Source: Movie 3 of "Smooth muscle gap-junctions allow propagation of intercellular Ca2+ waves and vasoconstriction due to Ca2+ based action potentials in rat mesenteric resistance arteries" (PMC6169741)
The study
The authors isolate small resistance arteries from the rat mesentery, stimulate one end locally, and record calcium and force along the vessel to test how signals travel between smooth muscle cells.

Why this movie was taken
It is part of the basic description of responses to local depolarisation, with no channel-modifying drugs described for this recording. A segment about 3 mm long is loaded with the calcium indicator fluo-4 (greyscale, brighter when calcium rises). A 10 s pulse of 60 mM KCl is ejected from the focal delivery tip at the downstream end, T1 (left); T2 (right) is the upstream end. The arrow shows the bath flow, from T2 towards T1. Single panel, spinning-disc confocal imaging, 23 °C. Images in this study were acquired at 33–70 frames per second, but the movie's frame interval is not stated; no clock or scale bar is visible.

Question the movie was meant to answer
Does calcium in the artery wall change with a local KCl pulse, and if so where and when?

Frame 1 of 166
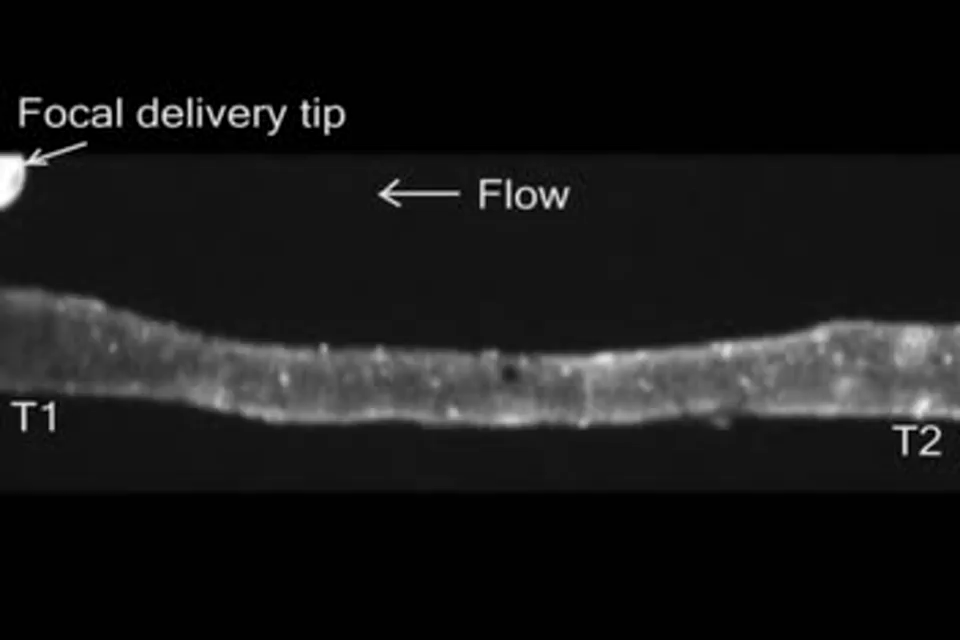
The smooth muscle of this mesenteric resistance artery appears to be at rest, with no locally raised calcium at T1, where the KCl will arrive. The wall there has a low, diffuse fluo-4 signal, somewhat dimmer than toward T2. One frame cannot separate lower calcium from uneven dye loading or focus, so the change from each region's own baseline will matter. The scattered bright spots may be heavily loaded cells or cells with raised calcium. No segment is sharply narrowed, which fits a relaxed wall.

In such arteries, smooth muscle cells wrap around an endothelial tube, and gap junctions can pass current between neighbouring cells. At rest, potassium conductance holds the muscle membrane negative, keeping most voltage-gated calcium channels shut. Raising external potassium to 60 mM shifts the potassium equilibrium potential and depolarises the cells. L-type channels then typically admit calcium, which activates myosin light-chain kinase through calmodulin and drives contraction. KCl can also depolarise perivascular nerves, releasing transmitter.

The experiment asks whether calcium rises only in directly depolarised cells or also upstream. Because bath flow runs from T2 toward T1, it should carry KCl away from the distant wall, so a rise at T2 would point to a signal travelling within the artery.

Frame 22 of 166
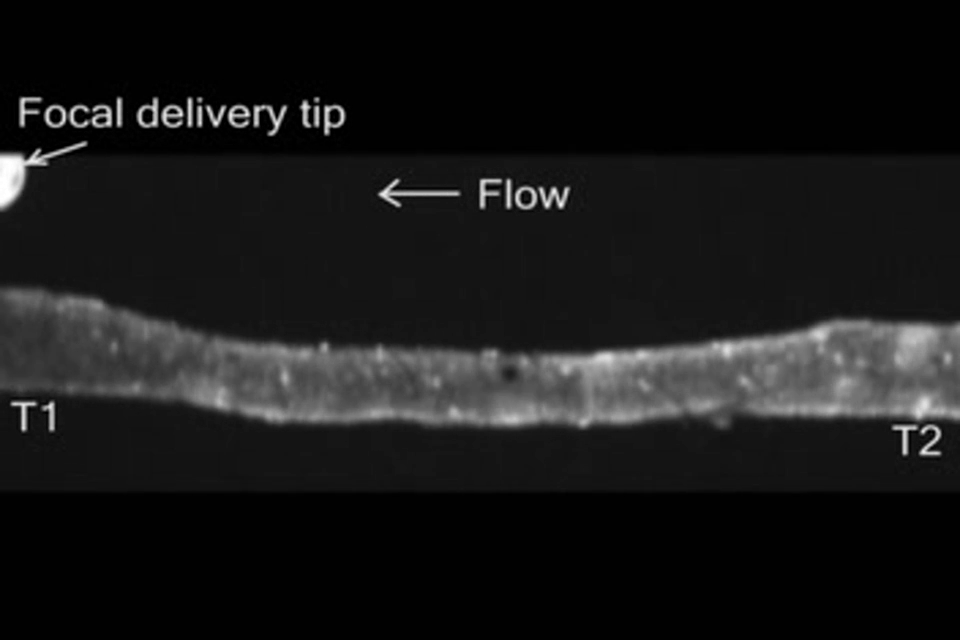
The artery wall remains at rest: neither T1 nor the wall upstream shows a sustained rise in fluo-4 signal, and the vessel neither narrows nor shifts as contracting smooth muscle would make it do. The KCl has probably not yet reached the muscle; nothing in the recording has marked a pulse so far, although a delay between delivery and response cannot be ruled out.

The stretch gives a stable baseline for each region, with regional signal varying by only about 1%. The wall at T1 stays dimmer than the wall toward T2, so later changes should be judged against each region's own starting level. The scattered bright spots hold their places and roughly their brightness, which favours heavily loaded or persistently calcium-high cells over brief calcium transients. No coordinated spontaneous wave crosses the wall, though small or very brief events in single muscle cells could be missed at this resolution.

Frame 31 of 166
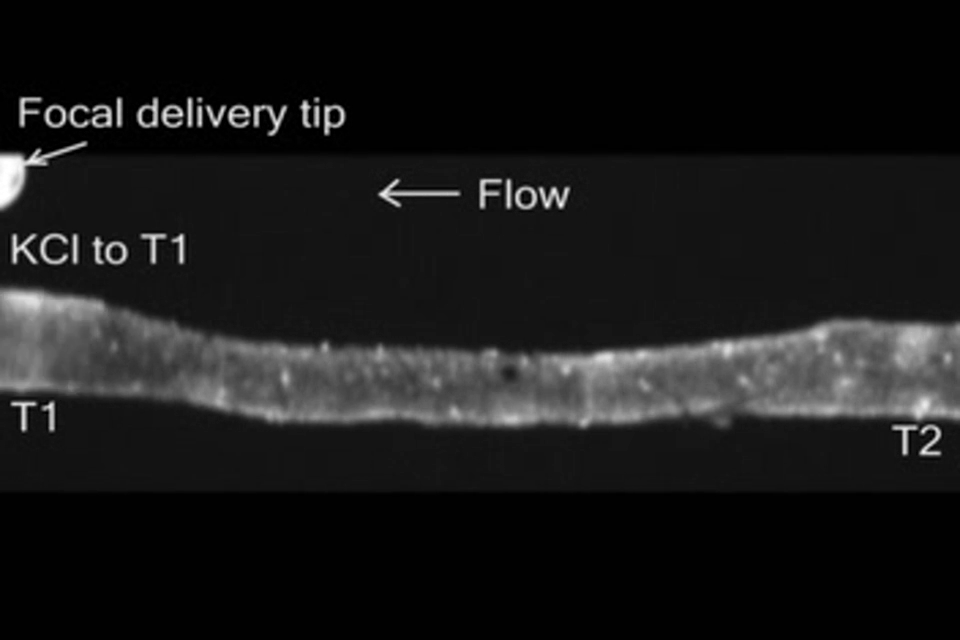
The smooth muscle at T1 has begun to respond to KCl: its calcium rises abruptly as delivery starts. Fluo-4 signal is flat through frame 29, up by only a tenth or so near the tip at frame 30, when the KCl label appears, and about two and a half times its baseline there by frame 31. The preceding stretch is therefore a pre-stimulus baseline.

The rise spans the full width of the vessel in bands running across it, as expected if circumferentially wrapped muscle cells respond together. The strongest signal lies near the delivery tip, with a weaker rise just upstream ending at a fairly distinct border. Beyond it, the wall as far as T2 stays at baseline, so no upstream calcium response is visible yet. Direct depolarisation opening L-type channels is the likeliest cause, though the frames cannot exclude a contribution from nerve-released transmitter. The wall has not clearly narrowed, consistent with calcium rising before myosin phosphorylation builds force.

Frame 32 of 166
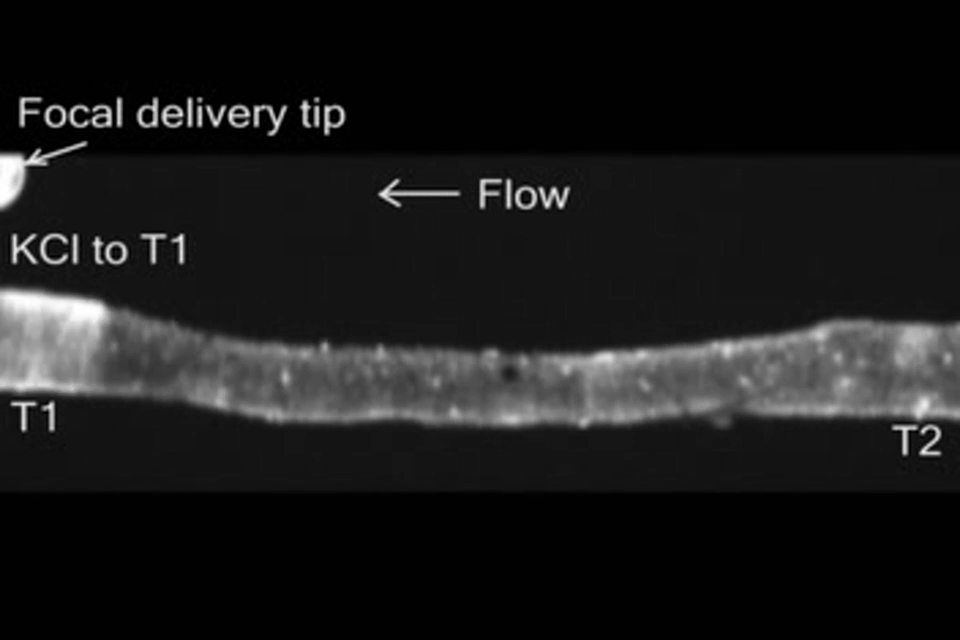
The muscle at T1 is now admitting calcium across a growing exposed stretch: within one frame the fluo-4 signal climbs to about three and a half times baseline near the tip, and the weakly active zone just upstream nearly catches up. The responding edge also moves upstream, by roughly a quarter to a third of a vessel diameter depending on the level used to define it, while wall spots hold still, so newly responding muscle rather than sliding tissue explains the advance. Onset is therefore graded, earliest nearest the tip. Bands still cross the vessel, as expected of circumferential muscle, and the side facing the tip is brightest, perhaps because KCl is most concentrated there, though wall seen edge-on also looks brighter.

The edge could mark KCl spreading along the wall before the opposing bath flow holds it, or depolarisation passed upstream through gap junctions; fluo-4 reports neither KCl nor voltage. The wall beyond, as far as T2, stays at baseline, and T1 has not clearly narrowed.

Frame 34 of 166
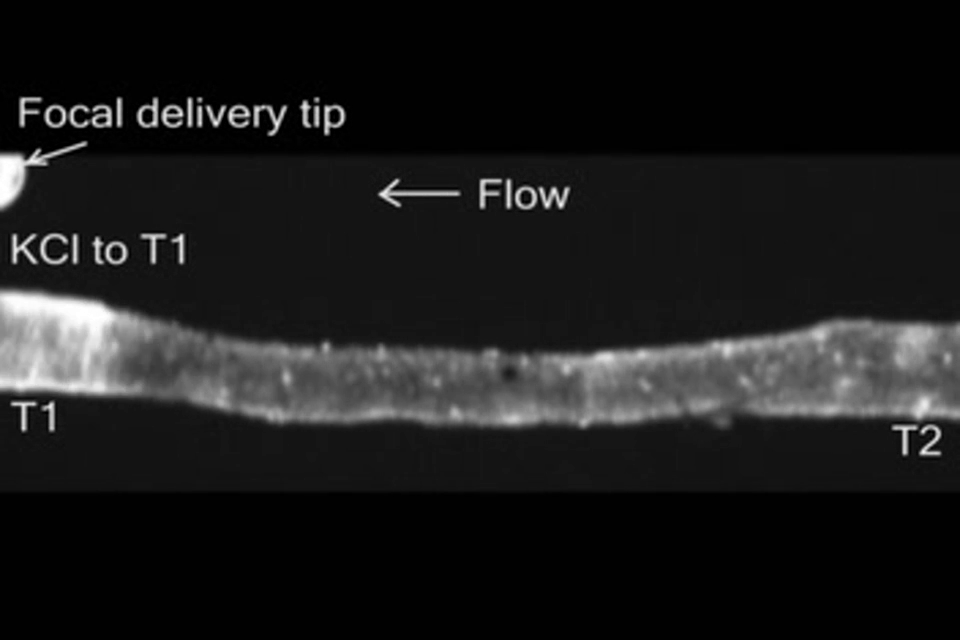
The calcium response is spreading upstream along the muscle, against the bath flow, while calcium climbs more slowly inside the active territory. Over two frames the responding edge advances by about a quarter of a vessel diameter, less per frame than in the first step. Wall spots at the edge stay put, so newly responding cells explain the advance better than tissue sliding. The KCl stream may be widening, or current from depolarised neighbours may be bringing edge cells to L-type threshold; the frames cannot separate these.

Individual circumferential bands now differ more in brightness, suggesting that neighbouring cells differ in calcium entry or dye content. T1 has narrowed by roughly 4%, mostly from the tip-facing side, possibly the first shortening as myosin phosphorylation catches up, though brightening of the wall makes so small a shift uncertain. The rest of the wall to T2 stays at baseline, showing no long-range calcium signal yet.

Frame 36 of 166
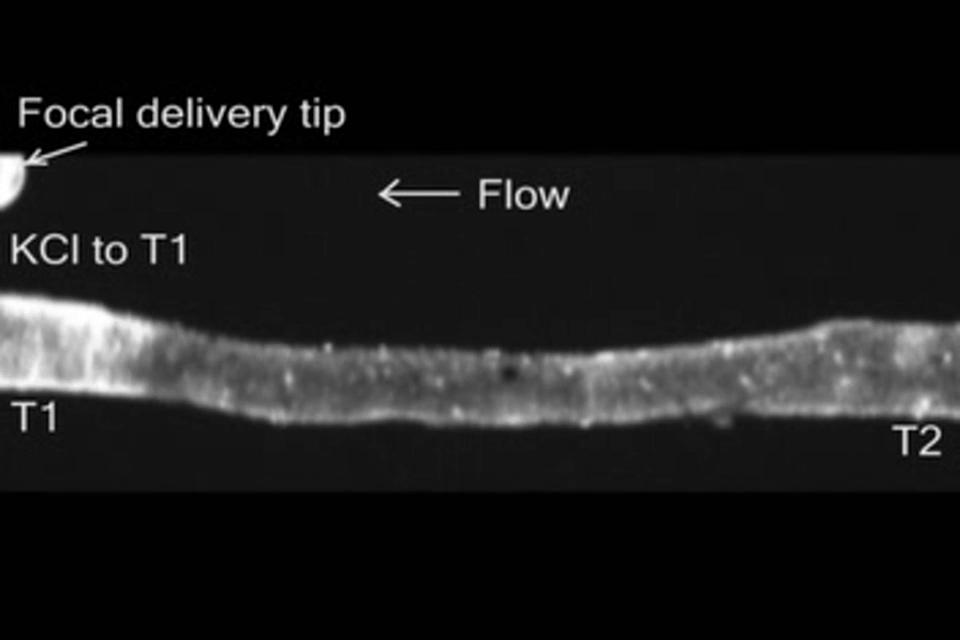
The calcium response keeps spreading upstream along the muscle at much the same pace as just before, about a tenth of a vessel diameter per frame. Roughly another fifth of a diameter joins the active territory, its fluo-4 signal intermediate at frame 35 and brighter by frame 36. The wall brightens along a gradient rather than as a uniform block: at each place the signal climbs over several frames, later with distance from the tip, in bands across the vessel and most strongly on the side facing the tip.

A steadily advancing front weakens the idea of a fixed KCl edge. Current through gap junctions could be bringing these cells to L-type threshold in turn, but a widening KCl plume would also favour the tip side, so the frames cannot decide.

T1 is now shortening: it is about 8% narrower than at rest, mostly through inward movement of the tip-facing wall, and nearby wall spots have begun to slide slightly toward T2. Beyond the front, the wall as far as T2 still shows no calcium rise.

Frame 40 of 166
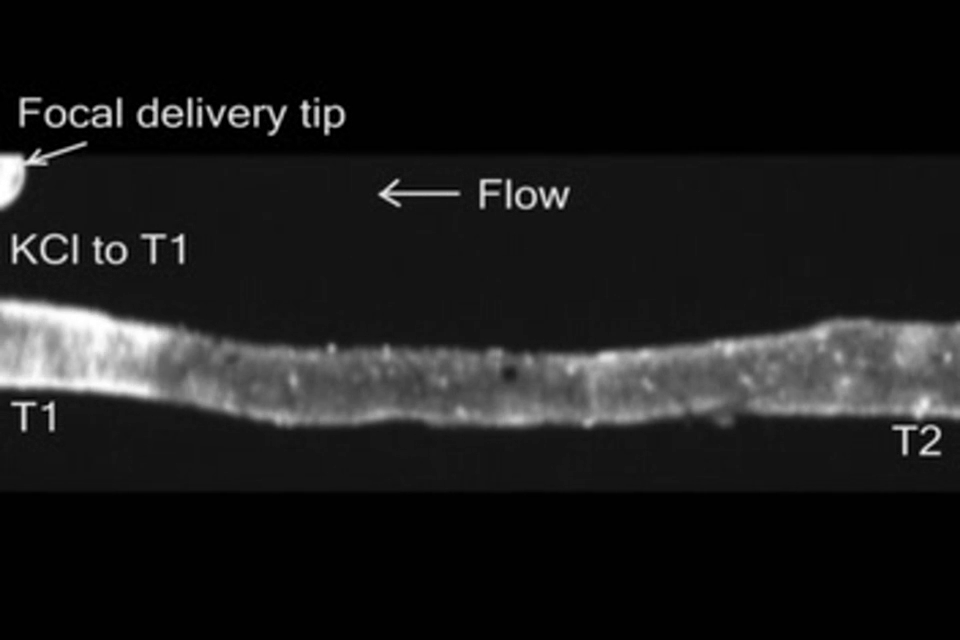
The muscle at T1 is contracting strongly while its calcium stays high. The tip-facing wall moves inward in small steps and the opposite wall follows slightly, narrowing the vessel by a further 8% to about 85% of its resting width. Its lag behind the calcium rise fits the time needed to phosphorylate myosin and build force.

The steep calcium front has slowed sharply. Its edge moves a little farther upstream, but the nearby wall slides the same way: bright spots just upstream shift toward T2 while a dark mark mid-vessel nearly stays put. Tissue movement explains roughly a third of the advance. Followed in the moving tissue, the last-recruited wall still fills in and a strip just beyond it starts a weaker rise, so recruitment continues at lower strength.

Slowing would fit coupled depolarisation falling toward L-type threshold with distance, or a KCl plume reaching a steady edge. As circumferential muscle squeezes, the active segment may lengthen and push its relaxed neighbour. The wall beyond, to T2, shows no calcium rise.

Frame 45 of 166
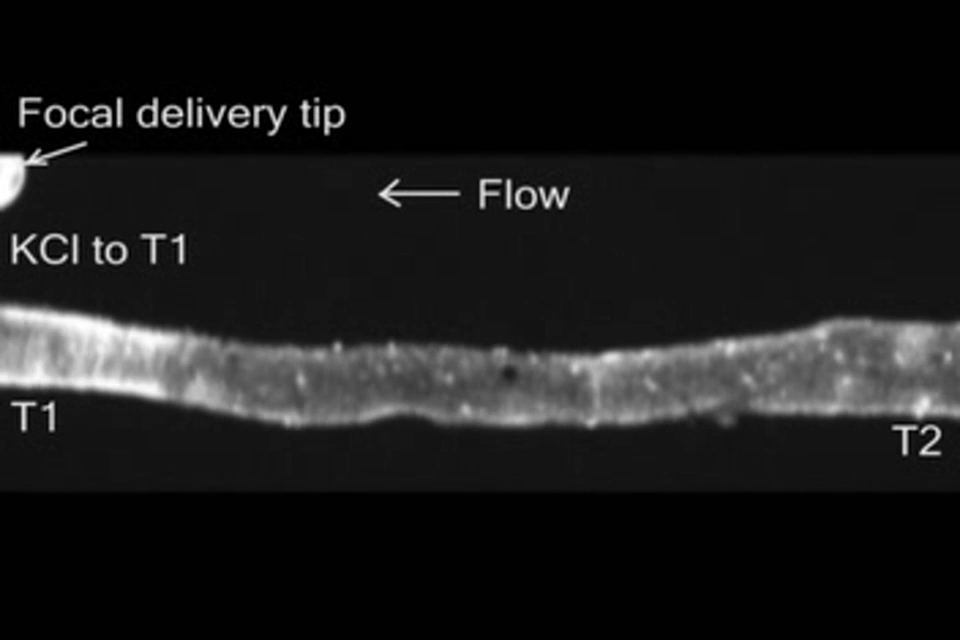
The muscle at T1 keeps shortening while its calcium passes its peak and begins to ease, with KCl still labelled on. The tip-facing wall moves inward in small steps and the opposite wall moves less, narrowing the vessel by nearly another tenth. Fluo-4 signal near the tip dims modestly even as narrowing concentrates the dye, leaving individual circumferential bands more distinct. Partial L-type channel inactivation plus calcium uptake and extrusion could explain this; so could contraction shifting the wall out of focus. Continued narrowing fits force building more slowly than calcium.

The steep border advances little beyond its tissue: it and spots upstream slide toward T2 by similar amounts. Just beyond it, however, a strip of wall that has hardly narrowed rises from about 1.4 to 1.8 times its own baseline, including a patch on the wall away from the tip. Calcium is therefore still rising, more weakly, at the territory's margin. A shallow indentation in the quiet wall farther upstream deepens, suggesting that passive tissue is buckling under the push. Toward T2, calcium stays at baseline, so the response remains local.

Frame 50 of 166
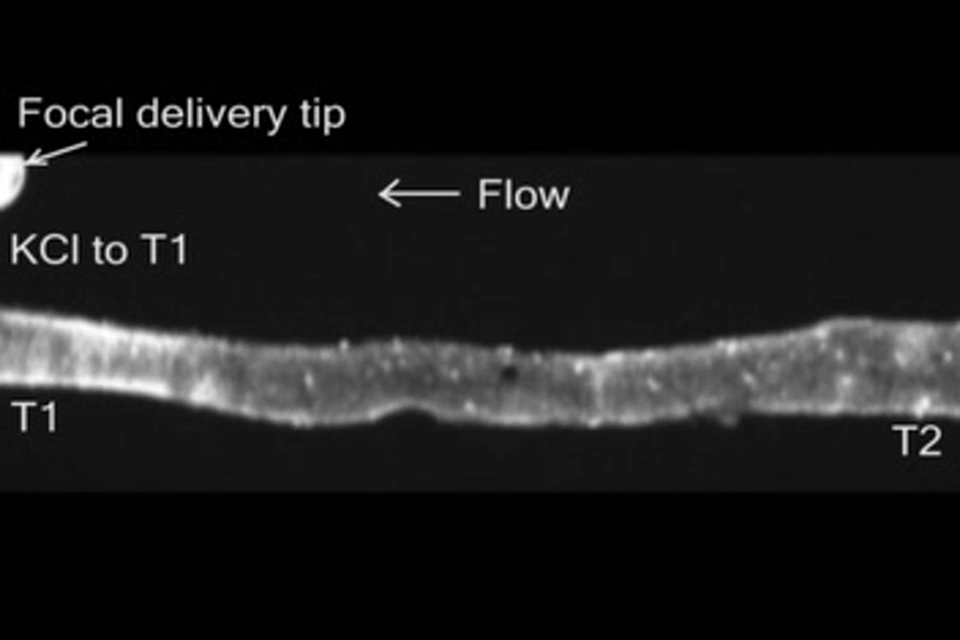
The muscle at T1 keeps contracting as its calcium eases further, with the KCl label still on. The tip-facing wall creeps inward and the opposite wall follows slightly, narrowing the vessel by several percent more, while fluo-4 bands nearest the tip dim modestly. Force can keep building because calcium, though past its peak, is still well above baseline, although wall leaving focus could add to the dimming.

The steep calcium border has essentially stalled in the tissue: it and the spots just upstream slide toward T2 together. The strip just beyond it still brightens, to about twice its own baseline, while muscle nearer the tip dims. Because that strip keeps nearly its full width, rising calcium explains it better than dye packed by narrowing, though shortening along the vessel could add a little. The margin is thus later and weaker than the core, as expected where depolarisation or KCl arrives attenuated. The indentation deepens and the opposite wall bows outward, favouring passive bending without a local calcium rise.

Wall spots near the dark mark now seem to shift past it, so the mark may not belong to the wall and was a doubtful tissue reference. Toward T2, calcium stays at baseline.

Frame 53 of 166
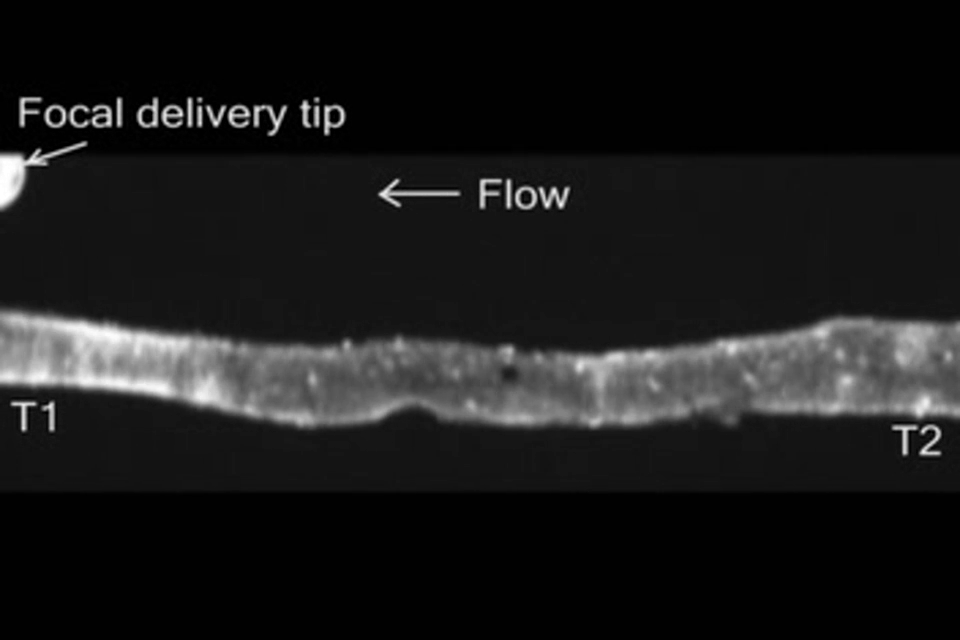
The KCl pulse has just ended according to the label, gone at frame 53, but the muscle at T1 is still activated and shortening. Its fluo-4 bands remain about three times baseline with at most slight further dimming. One frame is too soon to expect recovery: bath flow must clear the potassium, the membrane must repolarise to close L-type channels, and calcium must then be pumped out or into stores.

If the label, which spans 23 frames, marks the full 10 s pulse, frames are about 0.43 s apart. Calcium therefore rose within roughly a second, narrowing became clear after 2–3 s, and calcium near the tip began easing after about 4–5 s while KCl continued, consistent with partial channel inactivation.

The vessel at T1 narrows by a few percent more, to about two-thirds of its resting width. Nearby upstream spots and the deepening indentation still slide toward T2, while wall farther upstream nearly holds still, so the slack segment absorbs the push. The steep calcium border moves with its tissue, and the weaker margin beyond it gains little more. T2 stays at baseline: no long-range calcium rise appears by the pulse's end.

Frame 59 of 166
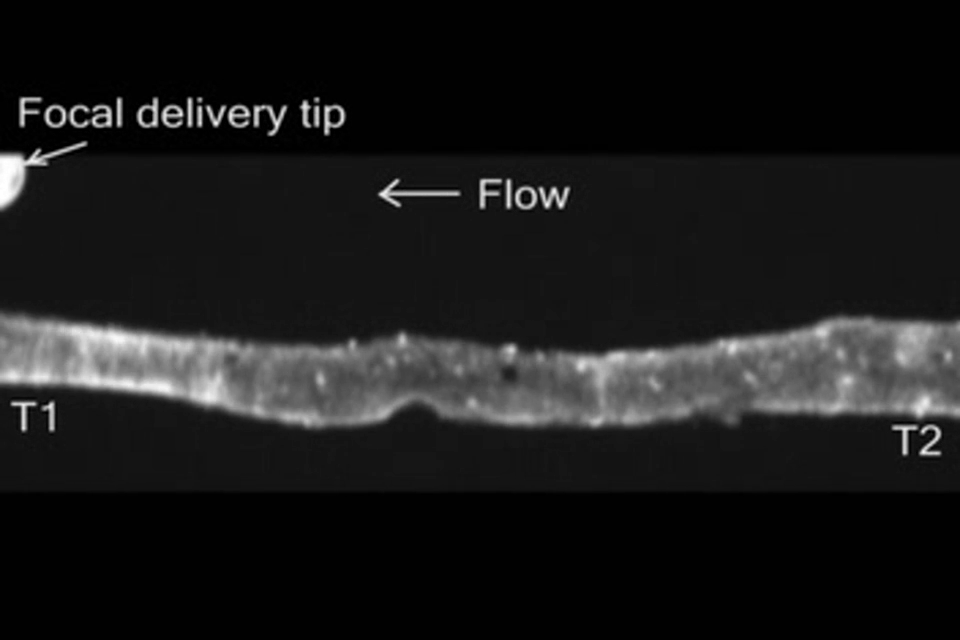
The muscle at T1 keeps contracting after the KCl label has gone, because its calcium stays well above baseline. Its fluo-4 bands dim only slightly over about 3 s, if the frame interval estimated earlier holds, with the clearest easing close to the tip. Calcium is therefore leaving far more slowly than it entered. Residual potassium around or within the wall may be keeping some L-type channels open, while extrusion and store uptake are probably slow at 23 °C; fluo-4 cannot separate these.

The tip-facing wall moves inward in small steps while the opposite wall nearly holds, narrowing the vessel by several percent more. Force can outlast the stimulus while myosin remains phosphorylated, since dephosphorylation is also slow.

The border and nearby upstream spots still slide together toward T2, and the indentation shifts with them, so there is no sign of new recruitment. The distant wall holds still and its calcium stays at baseline, giving no delayed long-range response so far.

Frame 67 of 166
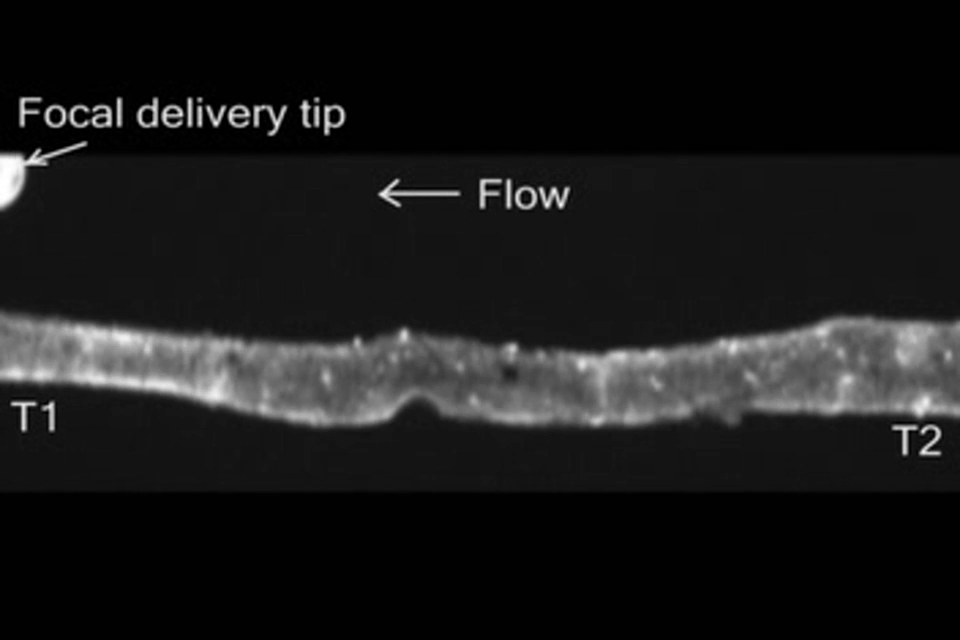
The muscle at T1 is now clearly beginning to recover its calcium, yet it has not begun to relax. Fluo-4 signal fades gradually across the whole active territory, so its upstream border stands out less from the quiet wall, although the bands are still above baseline. The fade runs along the entire territory but is proportionally slowest at the weaker upstream margin, which was also the last to rise. As the bath clears potassium, the membrane probably repolarises and L-type channels close, letting pumps, exchange and store uptake outpace entry. Loss of focus could add to the dimming, but narrowing should concentrate dye and work against it.

The vessel narrows by only another two percent or so, and nearby upstream spots slide a little farther toward T2, both more slowly than before. The whole segment near T1 also shifts sideways slightly, so the separation of the two walls, rather than the position of either, shows this. Force is therefore probably near its peak, held by myosin that is still phosphorylated and by slowly detaching cross-bridges.

The indentation persists, as expected while the push remains. Toward T2, calcium stays at baseline.

